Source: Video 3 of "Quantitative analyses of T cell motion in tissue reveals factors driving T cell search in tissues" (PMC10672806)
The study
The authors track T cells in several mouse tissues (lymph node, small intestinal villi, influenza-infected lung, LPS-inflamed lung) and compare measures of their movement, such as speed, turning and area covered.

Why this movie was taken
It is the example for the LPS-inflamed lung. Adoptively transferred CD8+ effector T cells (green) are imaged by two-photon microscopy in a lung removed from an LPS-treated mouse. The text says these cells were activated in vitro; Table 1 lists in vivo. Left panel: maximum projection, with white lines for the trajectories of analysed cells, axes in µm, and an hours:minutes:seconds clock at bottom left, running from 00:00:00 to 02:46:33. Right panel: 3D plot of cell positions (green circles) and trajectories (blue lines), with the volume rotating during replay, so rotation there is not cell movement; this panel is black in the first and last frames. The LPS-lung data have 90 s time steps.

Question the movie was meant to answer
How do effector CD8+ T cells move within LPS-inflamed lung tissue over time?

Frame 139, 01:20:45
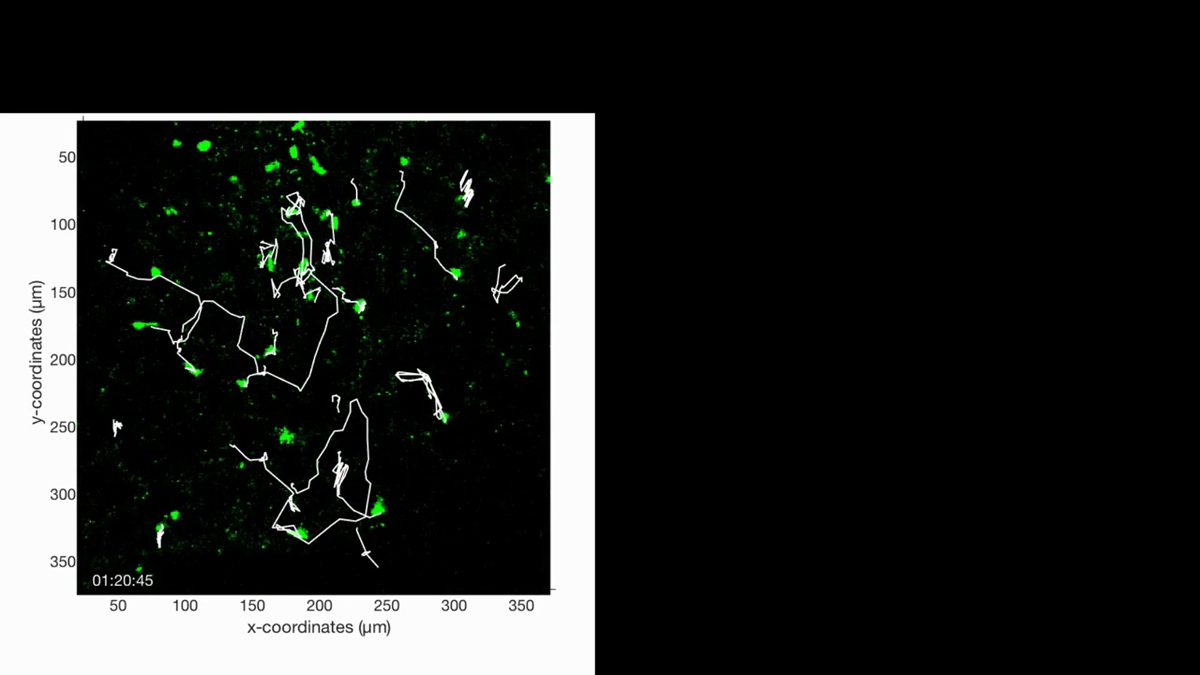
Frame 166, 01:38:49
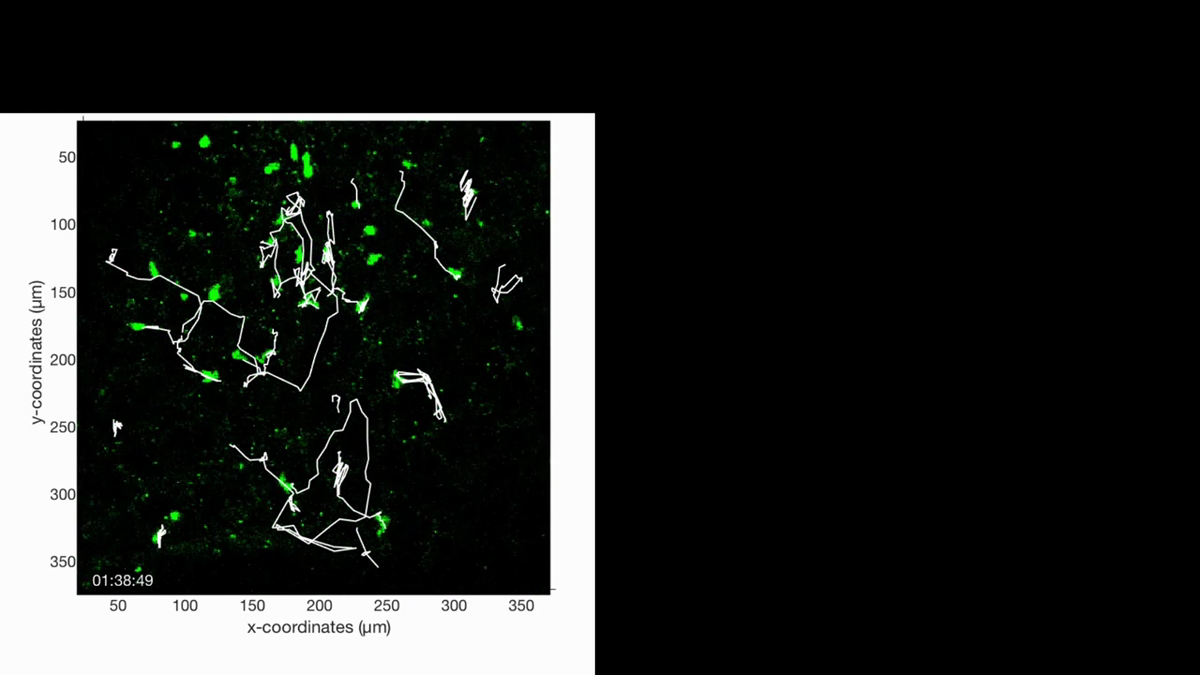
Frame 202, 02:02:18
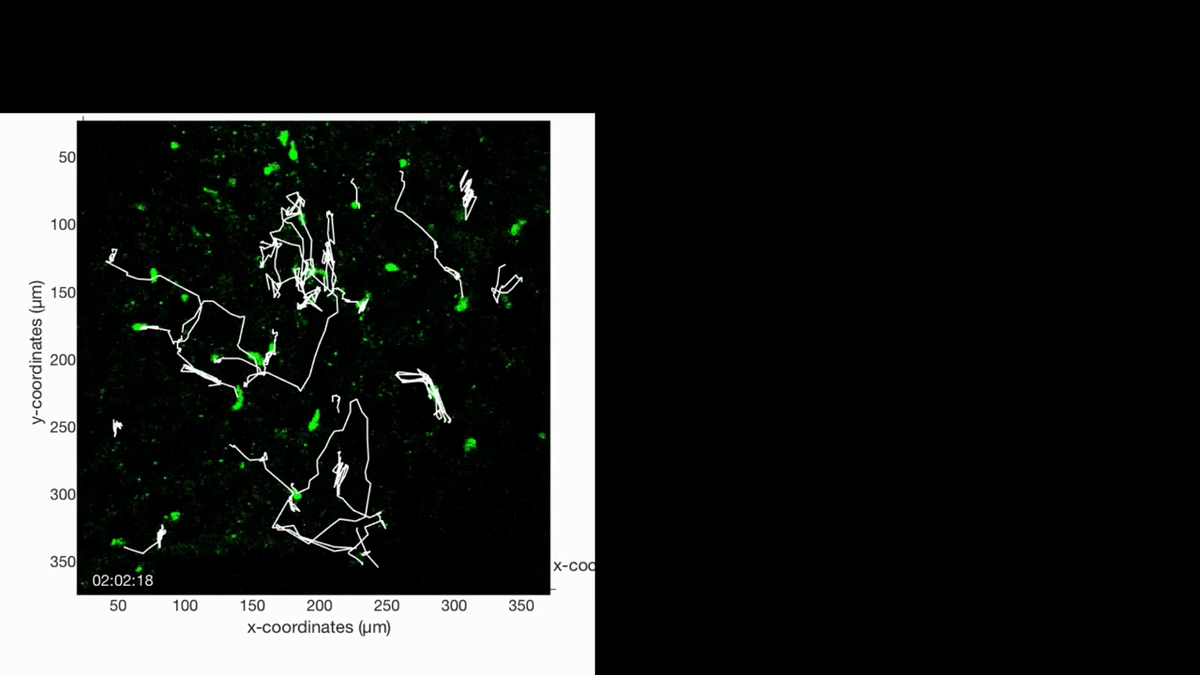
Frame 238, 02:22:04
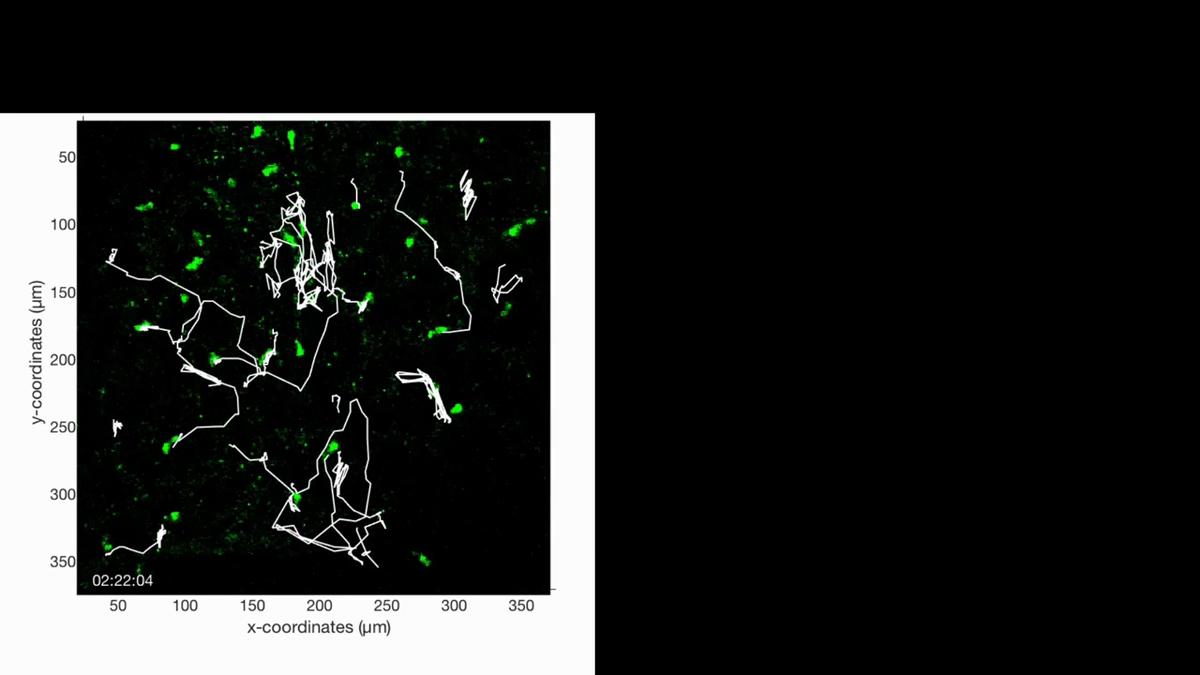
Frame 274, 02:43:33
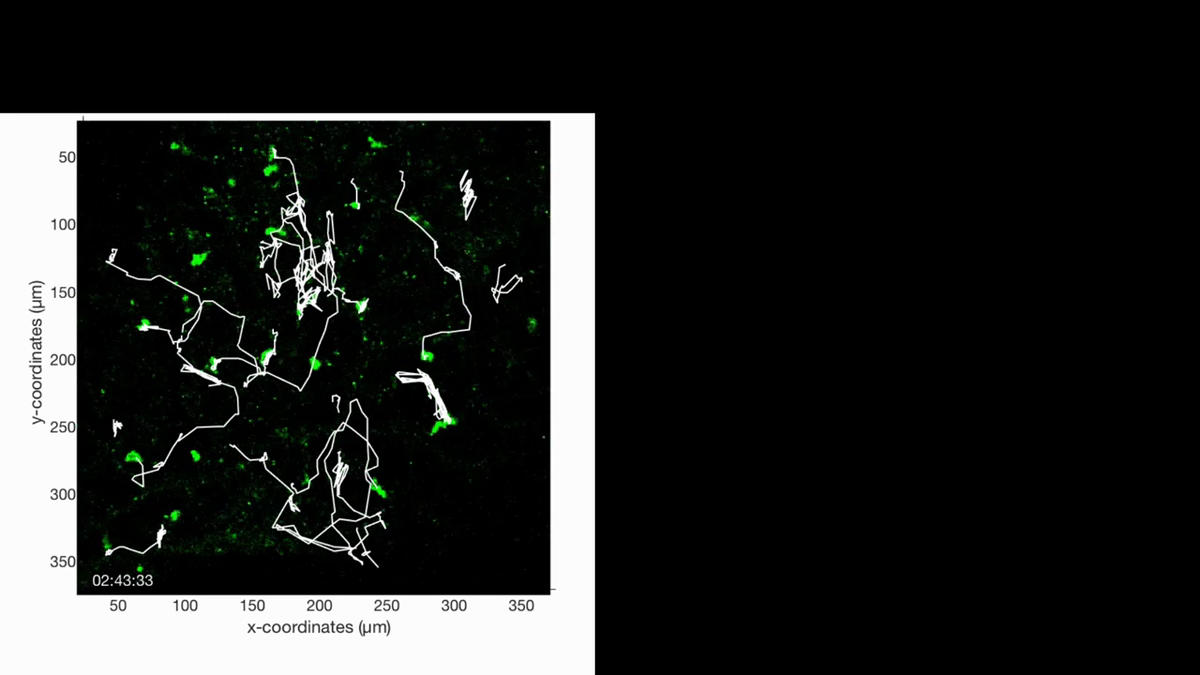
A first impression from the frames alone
Park-hop-park: long arrests separated by single relocations of about 20-45 µm. Seen: several cells do not go from stalled to freely exploring. They make one hop and stall again. The lower-left cell jitters for nearly two hours, moves about 30 µm or a little more (about frames 192-208), then sits at its new place to the end. A body leaving the mid-field pair moves about 20-30 µm (about frames 160-176) and then stays for roughly an hour. One of the pair at the first rounded site moves about 25 µm and then holds for over an hour. The shuttling cell also relocates about 30 µm and settles. Inference: this could be search between discrete holding sites, perhaps septal junctions or vessel branch points, with a hop length set by tissue spacing. Ordinary intermittent walking would give a broad spread of run lengths, and four cells are too few to decide.

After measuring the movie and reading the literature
Lung T cells park, hop, and park again
In one movie of an inflamed mouse lung, three of four named T cells rested for about an hour or more in total, moved 20-40 micrometres and rested again for half an hour or longer, but their hop lengths cannot be told apart from the stop-and-go movement already published for these cells.

Two tests the claim needs could not be run: no vessels or septa are labelled, and the 3D panel is black. Whether cells park at particular tissue sites is therefore untested.

What is seen is that three of the four named cells park, move once and park again. The lower-left cell jitters for 115 minutes, crosses 40 µm in seven minutes and stays at its new place to the end, while a neighbour does not move for 161 minutes. Drift is too small to produce this. Two others make moves of 28 and 22-31 µm between long rests, but each was touching another cell as it left, so their identity is inferred. The fourth, the shuttle cell, rests 26 minutes and moves on.

The biological claim is a hop length set by tissue. Among 41 track chains, I find 10 hops in 7 chains joining stalls of 20 minutes or more (13-54 µm; 6 of 10 within 20-45 µm). In a second segmentation eight such hops match 44 other runs in length (KS P=0.56) and spread. Simulated two-state walks with hand-set durations fit the ten hops (P 0.14-0.86) and put 44-60% of their own hops at 20-45 µm. Against this reading, the hops are slightly tighter than an exponential in every direct segmentation, closest to significance at a 12 µm stall radius (P=0.08), and eight hops have only 0.38 power for a length SD of 10 µm. A loose scale is thus neither shown nor excluded.

Contact with an arriving cell does not clearly trigger departure: 5 of 22 encounters, against 11% expected, P=0.09. An earlier backward test looked positive (8 of 20 against 4.2) but was biased.

No other movie can test repetition. The influenza-lung movie shows no hops between 15- or 20-minute stalls, but neither, almost, does this movie when cut to 44 minutes (0-1); the other two are shorter.

The source paper reports confinement, back-and-forth and stop-and-go motion here. The 2017 study that produced the movie describes cells confined for tens of minutes that then relocate straight, with reused paths. Only the small count of hops between long rests is added. One chain's return to two earlier resting places is a lead for reusable sites, no more. For this one movie, the finding is an instance of published behaviour.

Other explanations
1) Discrete holding sites with a tissue-set spacing: about 9%. For: 1 of 41 chains rested again near two earlier sites, (159,271) and (182,302), 39 µm apart, though this chain is stitched across a 5.4-min gap and its second stay at (160,276) was short; slight tightness of hop lengths. Against: no significant length scale. Site link untested.
2) An arriving cell dislodges a parked one: about 3%. For: two touching pairs broke up after an arrival; backward test 8 of 20 departures with a neighbour within 16 µm, 4.2 expected. Against: forward test, 5 of 22 encounters followed by departure within 12 min against 11% base hazard, P=0.09, and 17 of 22 stayed or their track ended. The backward test had sparse controls and merged blobs can end a stall, so I do not rely on it.
3) Drift, gaps or identity swaps make the hops: about 3% for the effect as a whole. Excluded for the lower-left cell; a live concern for 2 of the 3 named cells that fit.

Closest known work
PMC5647329 (Mrass 2017, opened), the origin of this movie. Same: cells move back and forth for tens of minutes, then relocate straight; 26% of 2-h tracks contain both confined and straight parts; tracks slightly better aligned with vessels than random; different cells reuse paths. What is left as new: only a small count of hops that join two long stalls, in one movie, with no length scale shown. In the passages read I found no such count; its figures were not viewed.
PMC10672806 (source, opened): same behaviour as confined ratio and time.
PMC10556561 (opened in part): brain T cells follow correlated random walks; says lung T cells had not been tested for Brownian or Levy walks.
PMC7886738 (abstract only): a bounded field distorts observed step lengths of intermittent movers.

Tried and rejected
Backward contact test: dropped for sparse controls and merge bias; forward test not significant. Influenza movie as a negative control: dropped, because 44-min windows of the LPS movie also fail to show the effect. Four stall segmentations: the set of hops changes with settings; the lower-left hop appears in all, while R, W and the elongated cell drop out or shift in some. 3D panel: black. Stall sites against tissue: no structure labelled.

